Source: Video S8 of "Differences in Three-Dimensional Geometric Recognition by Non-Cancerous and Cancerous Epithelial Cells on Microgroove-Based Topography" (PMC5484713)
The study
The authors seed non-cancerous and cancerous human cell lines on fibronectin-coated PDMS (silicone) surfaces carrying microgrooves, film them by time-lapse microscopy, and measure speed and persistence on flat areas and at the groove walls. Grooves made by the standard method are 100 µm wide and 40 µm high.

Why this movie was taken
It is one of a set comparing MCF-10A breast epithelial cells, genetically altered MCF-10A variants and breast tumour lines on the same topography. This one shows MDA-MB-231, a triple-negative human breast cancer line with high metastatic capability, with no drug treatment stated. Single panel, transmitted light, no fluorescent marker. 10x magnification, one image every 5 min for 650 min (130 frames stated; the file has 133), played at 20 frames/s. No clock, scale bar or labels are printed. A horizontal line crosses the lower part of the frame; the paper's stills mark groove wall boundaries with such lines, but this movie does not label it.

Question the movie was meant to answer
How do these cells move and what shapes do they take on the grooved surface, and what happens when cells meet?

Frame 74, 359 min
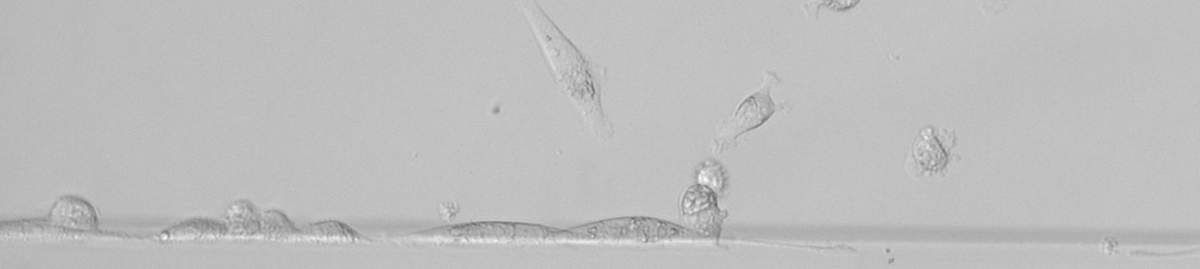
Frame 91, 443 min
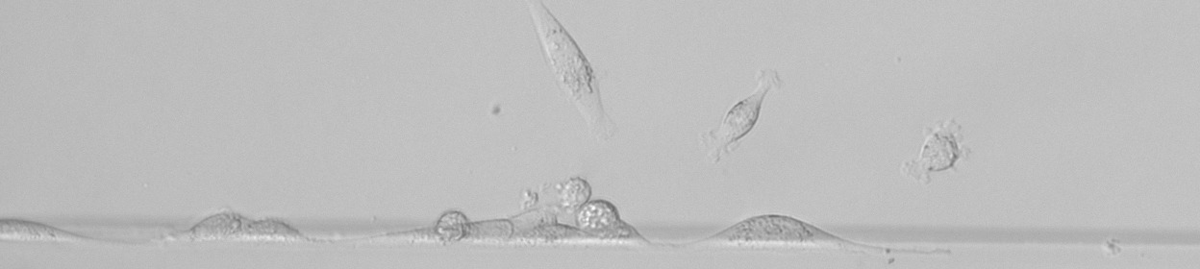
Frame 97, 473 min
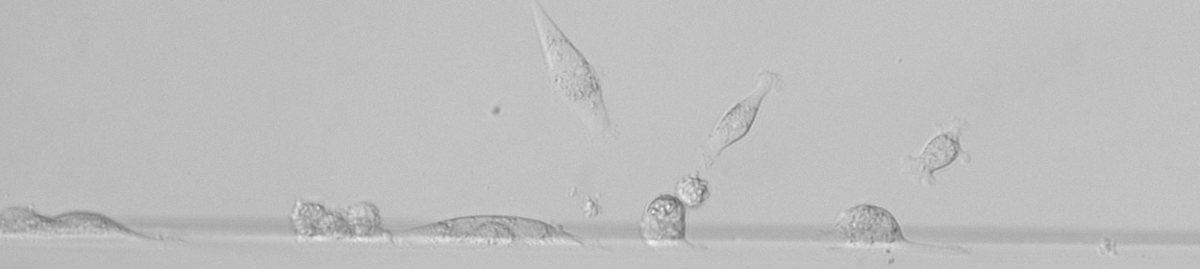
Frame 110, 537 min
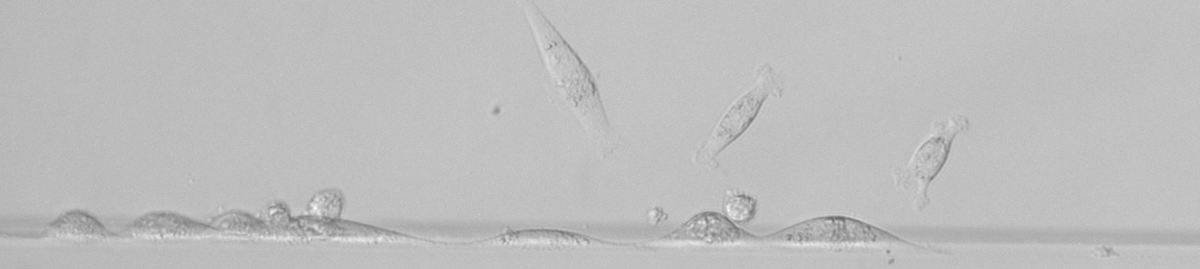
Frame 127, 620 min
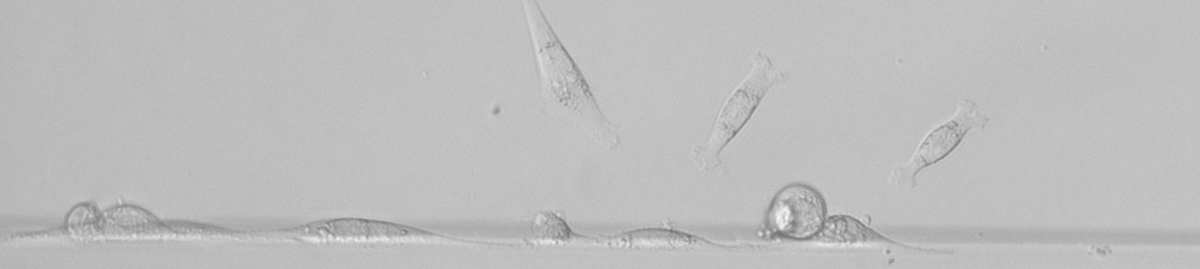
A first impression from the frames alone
A small cell fragment appears to advance steadily one way while intact wall cells go back and forth. Frames: a small rough body is near one place along the wall at 315-359 min, then appears progressively nearer the open end of the wall at 369, 389, 404, 463, 473, 483, 497 and 517 min, with a plateau to 537 min and little backtracking (around 443 min). From 359 to 537 min it covers roughly six to seven round-cell diameters. At 483 min it stands clear of any visible cell. A similar body lies beside the sphere by 611-620 min and is found on the carrier's side after the 625 min jump. It does not follow the carrier's large backward move between 404 and 423 min, so rigid towing is unlikely. Fixed debris on the open surface stays put, so this is not stage drift. Inference: it could be a motile cytoplast or large bleb, a body pulled by a thin tether, or one moved by the cells it touches. Known: anucleate fragments can crawl in some cell types. Its persistence would exceed that of the cells here. Continuous identity is uncertain.

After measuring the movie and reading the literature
A reshaping cell scrap travels along the wall
One small, constantly reshaping body in one film of breast cancer cells moves mostly one way along a groove wall, but not more steadily than the neighbouring cell it was compared with, and it may be either a known kind of self-moving cell fragment or loose cargo.

What the body is and what moves it cannot be settled here: there is no DNA, actin or membrane label, no flow tracer and no second MDA-MB-231 movie. The finding's main contrast also failed. In overlapping windows of frames 74-111 the body was straighter than the one cell measured in only 13 of 30, 15 of 26 and 14 of 20 cases, depending on window length.

What is seen is one small rough body, in one movie, travelling toward the open end of a groove wall. It can be followed through frames 61-127 and is neither stage drift nor a repeated-frame artefact. Over frames 65-127 it gains 315 px on a 534 px path, with 11 of 62 steps clearly backward. That bias exceeds random step signs (p 0.016 with the most cautious blocks tried). It moves straight at about 10 px per frame when clear of cell bodies, and stalls or is set back beside them. Just before, a body of the same look swings by about 80 px beside a reversing cell, and earlier small bodies ride wall cells back and forth. Its last leap is shared with the sphere and carrier.

The body looks live rather than rigid. Consecutive views, after the best in-plane rotation, agree at 0.47-0.82, against 0.96 for synthetic rotated copies and 0.33-0.39 for empty background. Out-of-plane tumbling or defocus could do the same. No tether appears in renderings that do show thin cell tails. It did not follow the carrier's two largest leaps.

Two explanations stay close. A self-moving fragment (about 45%) fits the reshaping and the motion clear of cells. It would also be expected: MDA-MB-231 cells are reported to release blebbing, nucleus-lacking vesicles, 10.9 um on average, that move independently of cells (PMC11906356, opened). Cargo moved by cells (about 35%) fits the stalls at contacts, the riding bodies, and the tendency of carrier steps to predict the body's next step (Spearman 0.49, uncorrected). Dictyostelium is documented to drag particles this way. Drifting debris (15%) and mixed identity (5%) remain.

The source paper's text as read, Fig. 4, the supplement text and Fig. S3/S4 report nothing on fragments. Five other movies showed none in 6-8 sampled frames each, which is weak evidence.

So the first reader's body and its net travel are real, the steadiness is overstated, and the motile-fragment idea is possible but unproven. If right, it is a further case of something already published in this cell line; only guidance by the wall would be new, and that is untested (0.12). Interest is modest.

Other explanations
1. Passive cargo moved by cells (stuck to membrane, tails or an unseen thin lamella, or nudged), about 35%. For: stall on a cluster cell's tail 65-73 and against the carrier 105-111; one-frame-lag correlation; small bodies riding wall cells in frames 20-45 and 114-129; last jump shared with the sphere. Against: moves off cell bodies at 62-64 and 97-101; moves along a nearly still cell at 75-83.
2. Loose dead debris in slow flow, cells acting as barriers, about 15%. For: similar rightward step in two clear windows; imaging is in static medium (Methods) but convection is possible. Against: about 26 px/frame at 61-64, leftward excursions, reshaping; one small speck stays put about 18 frames, though it may be stuck. Not excluded: suspended tracers cannot be linked at 5-min spacing.
3. Several bodies joined by eye, about 5% within 61-127; likely if extended before frame 56.
Stage drift and repeated frames: excluded. Rigid tow by the carrier: excluded for frames 74-97 only.

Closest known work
PMC11906356 (opened, passages): the primary blebbisome paper. Human and mouse cells, including MDA-MB-231, release nucleus-lacking vesicles with continual contractile blebbing that are motile independently of cells; MDA-MB-231 mean diameter 10.9 um. Same: cell line, rough reshaping look, small size relative to cells, apparent independence. Differs: identity, nucleus and size in um unproven here; I saw no groove-wall motion in the passages read.
PMC12540046 (opened, passages): commentary on the same.
PMC6364505 (opened, passages): Dictyostelium drags passive particles by unspecific adhesion; particles stay still without contact. Matches the cargo rival.
Not opened, search listings only: PMC12905855 (blebbisomes in cancer), PMC7500557 (mechanics of enucleated cells), PMC7145876 (cancer cells on acute-angle microgrooves).
Left as new: only motion of such a body along a topographic wall, and that only if it is a blebbisome.

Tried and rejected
Claim that it is more persistent than cells: not supported (13/30, 15/26, 14/20 windows). Stage drift and repeated frames: rejected. Rigid tow by the carrier: rejected for 74-97. Visible tether: none found. First rotation test gave no numbers; rerun with controls in a check. Gain 2 view saturated. Flow test with suspended specks: not possible at 5-min spacing. Track before frame 56: abandoned, two bodies coexist. Comparison with more than one cell: not done. Physical units: no calibration.

